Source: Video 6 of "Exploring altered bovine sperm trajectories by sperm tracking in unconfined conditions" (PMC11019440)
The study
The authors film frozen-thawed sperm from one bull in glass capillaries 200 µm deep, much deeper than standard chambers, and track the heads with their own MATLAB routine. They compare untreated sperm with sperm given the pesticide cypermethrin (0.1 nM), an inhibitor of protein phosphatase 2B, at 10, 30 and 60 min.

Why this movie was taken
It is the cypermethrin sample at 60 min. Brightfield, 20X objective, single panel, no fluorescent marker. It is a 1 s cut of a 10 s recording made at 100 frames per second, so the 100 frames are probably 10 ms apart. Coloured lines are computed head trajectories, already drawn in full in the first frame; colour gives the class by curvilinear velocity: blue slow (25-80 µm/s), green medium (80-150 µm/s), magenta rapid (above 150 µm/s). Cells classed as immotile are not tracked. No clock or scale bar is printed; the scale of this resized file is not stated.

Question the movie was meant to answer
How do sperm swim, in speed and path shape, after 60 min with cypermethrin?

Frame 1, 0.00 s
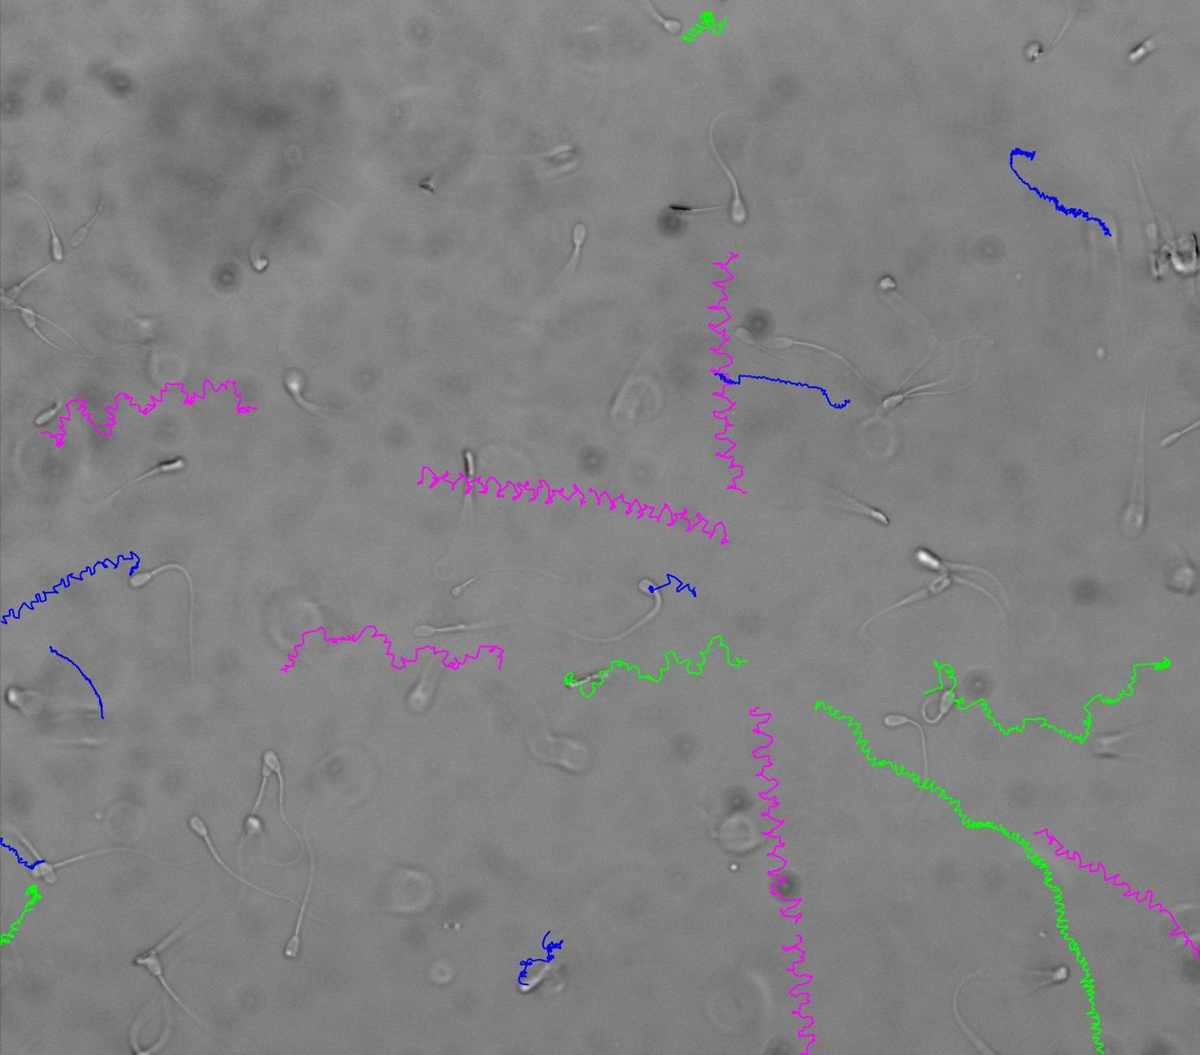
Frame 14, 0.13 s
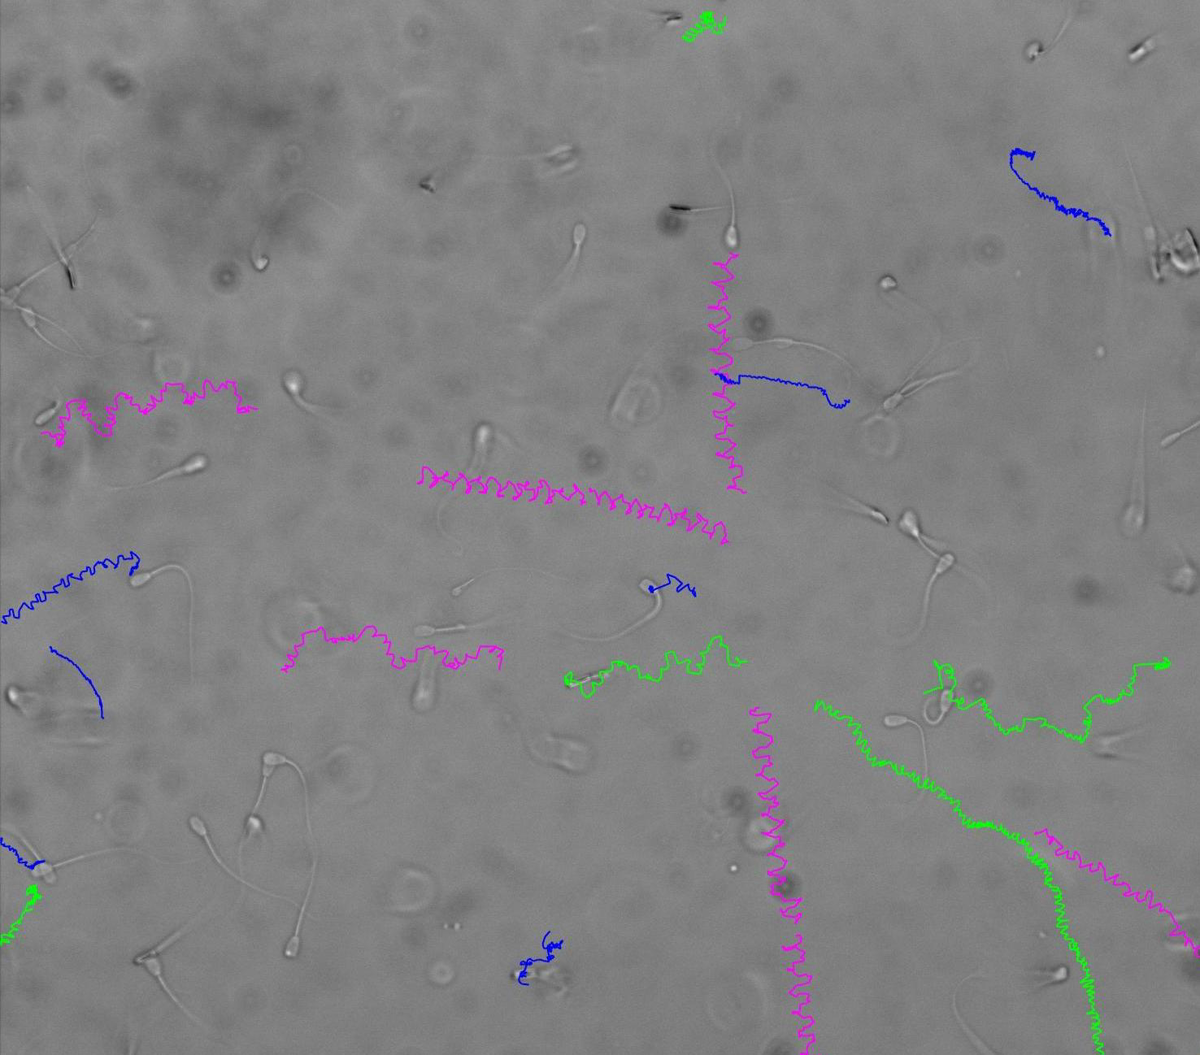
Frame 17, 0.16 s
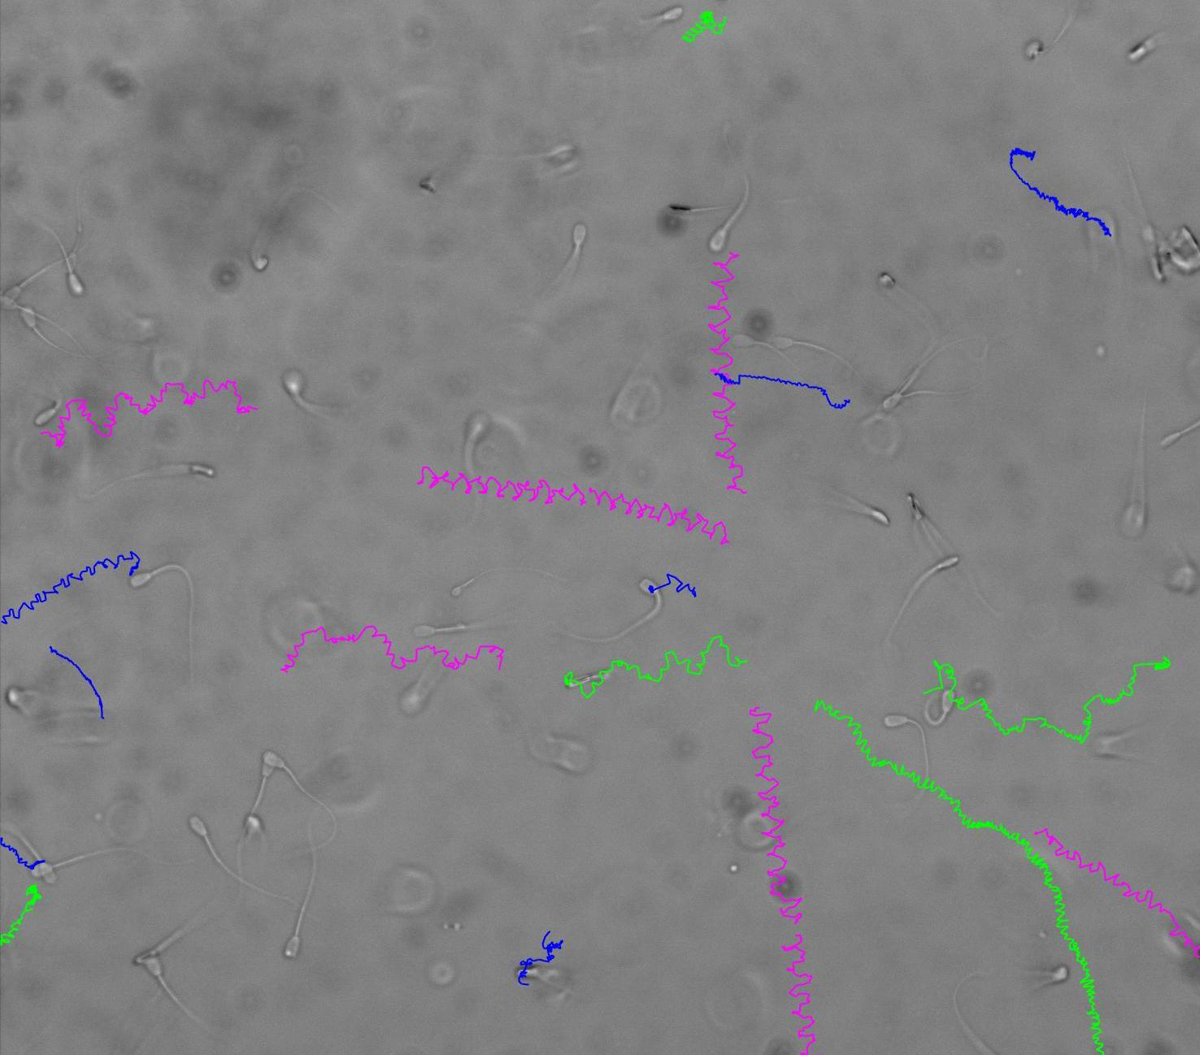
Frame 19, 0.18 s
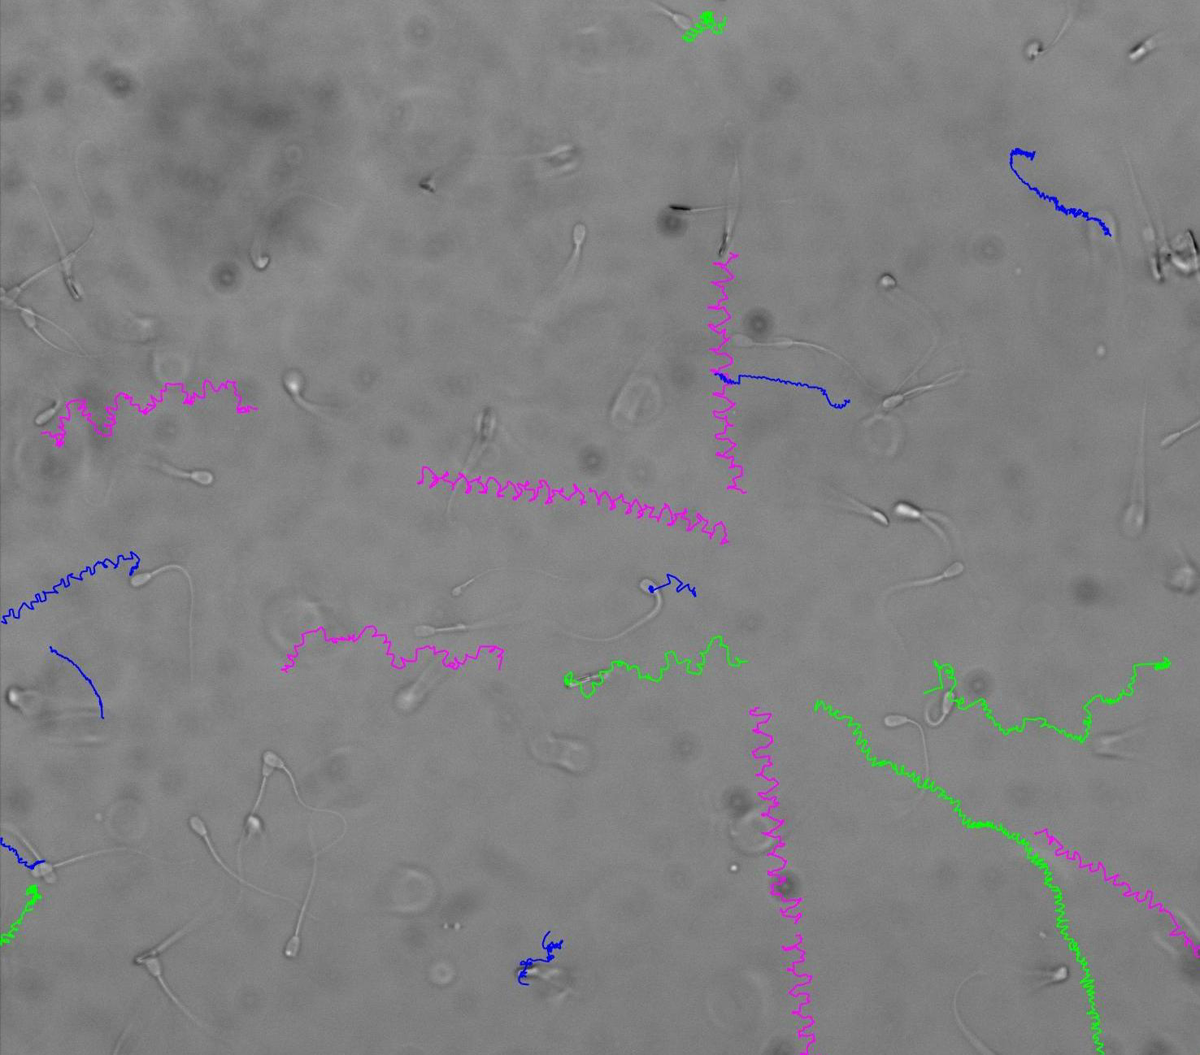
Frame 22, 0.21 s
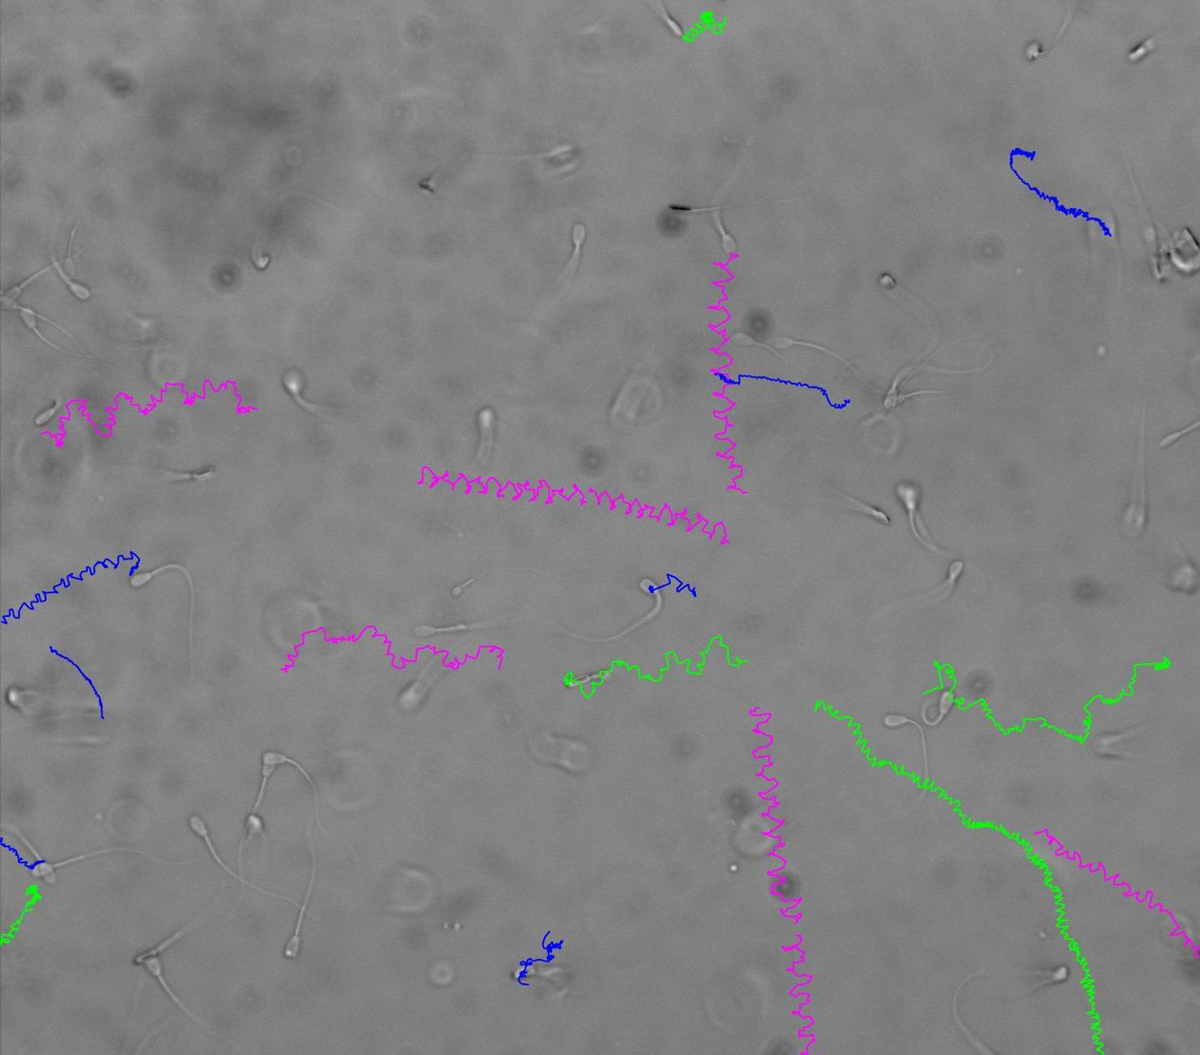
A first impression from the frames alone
A sperm motionless for the whole second sits at the dense end of a computed track, so it may be an intermittent swimmer. Seen: the head does not visibly move and the tail keeps its curve from 0.00 to 1.00 s, yet a slow-class zigzag begins in a dense dot exactly on this head and runs away from it by about two head lengths. Inference: the dot could be a long rest and the zigzag a burst of motion at another time in the 10 s recording. That would make quiescent-to-active switching a cell state in this thawed sample rather than death. A tracker jump onto a passing sperm, or a push by a neighbour, would draw a similar line.

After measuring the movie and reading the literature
A "still" bull sperm twitches its tail
One thawed bull sperm that looks motionless, with a J-shaped tail, sends a single bend down its tail for about a tenth of a second and then goes still again without getting anywhere, so it is probably alive and resting.

This rests on one cell and one complete event; no viability or calcium dye and no full 10 s recording is available, so 'alive' is inferred from motion.

The reader picked a sperm that seemed motionless with a J-bent tail, saw that a computed track starts on its head, and guessed an intermittent swimmer rather than a dead cell. The guess gains some support, but from the tail and not from the track.

The cell stays in place for the whole second. It is not motionless: its head moves about 2 pixels where stuck objects mostly move 0.3. Following the tail midline shows why. After about 0.4 s of near rest, one bend starts near the neck at about frame 70 and reaches arc 65-75 pixels at frame 78. It travels 10 pixels per frame (r = 0.98), peaks at 1.64 pixels rms against 0.24 at rest, and leaves the tail within 0.15 pixel of its former shape. Of seven cells tested this way in this movie, only this one shows it.

Could a passing sperm have rocked a dead cell? One neighbour that a defocused sperm demonstrably passes shows a pulse without a travelling bend, and the background near the target is quiet at the event. But the nearest sperm, 40 pixels away, makes its largest move, 0.75 pixel, at frame 73. The target's own tail could push it, or one flow could move both. A second, weaker event from frame 88 coincides with a growing defocused ring and may be passive. I hold the first bend to be the cell's own at about 0.75.

The zigzag is weaker evidence. No cell draws it in this second. It leaves the dot by a straight run of about 19 pixels, roughly 8 um by an inferred scale, above the link limit and just within the gap-closing limit in Methods. A join to another sperm is the likelier reading, but my automated test did not discriminate, and the paper's own splitting rule speaks against a single hop.

All five figures and the supplement were viewed or read; none shows such a cell. The behaviour is known: human 'type 4' sperm have a J-bent midpiece and arrest or twitch, with 100-500 ms bursts (PMC6736438). What remains new is the species and preparation.

No drug effect can be claimed. The files labelled control 30 min and cypermethrin 30 min are the same footage, which the authors should check.

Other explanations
1) Dead, flexible, unstuck cell rocked by fluid from a passing sperm: about 0.2 for the main bend, 0.45 for the frame 88 event. For: cell is not stuck, neighbour moves at frame 73, defocused ring to the right grows at frames 88-100. Against: the bend starts at the neck and travels; the one passive kick I can verify did not look so (1 cell).
2) Focus, stage or splice artefact: below 0.03. Stuck neighbours stay within about 0.2 px at the same frames; frame difference steady at 2.10-2.19.
3) Coloured track is a tracker join to another sperm or false detection: about 0.6. For: it leaves the dot by a straight run of about 19 px, about 8 um, above the 4.2-5 um link limit and just inside the 8.5 um gap limit. Against: the paper says tracks with a hop over 5 times the mean are split; collinear detections could draw the same line; the automated test did not single this track out.
4) True swim at another time: about 0.35. For: head points away from the zigzag, fitting arrival then arrest. Against: in this second there is no net gain.
5) Brownian wobble: fits the slow drift, not a travelling bend.

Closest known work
PMC6736438 (opened, passages), human sperm. Same: 'type 4' cells have the midpiece bent to a J or coil, arrest or twitch, with 100-500 ms bursts and stillness up to 20 s; the authors equate it with Burkman's 1984 freeze and freeze-flex cells (about 7% of cells in normal semen). Differs: human, cells followed for minutes and seen to switch, Ca2+ link by reference; here one frozen-thawed bull cell, 1 s, in 0.1 nM cypermethrin. What is left as new: only the species and preparation, and a kymograph of one bend.
Not opened, search openings only: PMC8812456 (Ca2+ oscillation and switching in human sperm), PMC7353979 (bovine flagellar waveforms), PMC4667638 (intermittent slither swimming in bull and human).

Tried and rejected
Longest straight run per coloured track, to prove a tracker hop: came out uninformative. It gave 10 px for the target (breaking the run seen by eye), within the medians of 9-15 px; maxima 14-23 px for other green and magenta tracks.
Rigid-motion fit: large residual at the event, but the unexplained fraction is also high in quiet frames; the kymograph carries the claim.
Automatic burst screen: mixed with passing sperm (V1 1012,979; V1 861,313; V2 525,290); possible on-off cells (V6 260,262; V1 629,747; V2 421,226) lack a usable tail, so no rate is given.
Neighbour test: came out partly against a purely private twitch.
Control against treatment: abandoned, Videos 2 and 5 identical.
Searches for a bull-specific report found none, limited to open titles and abstracts.

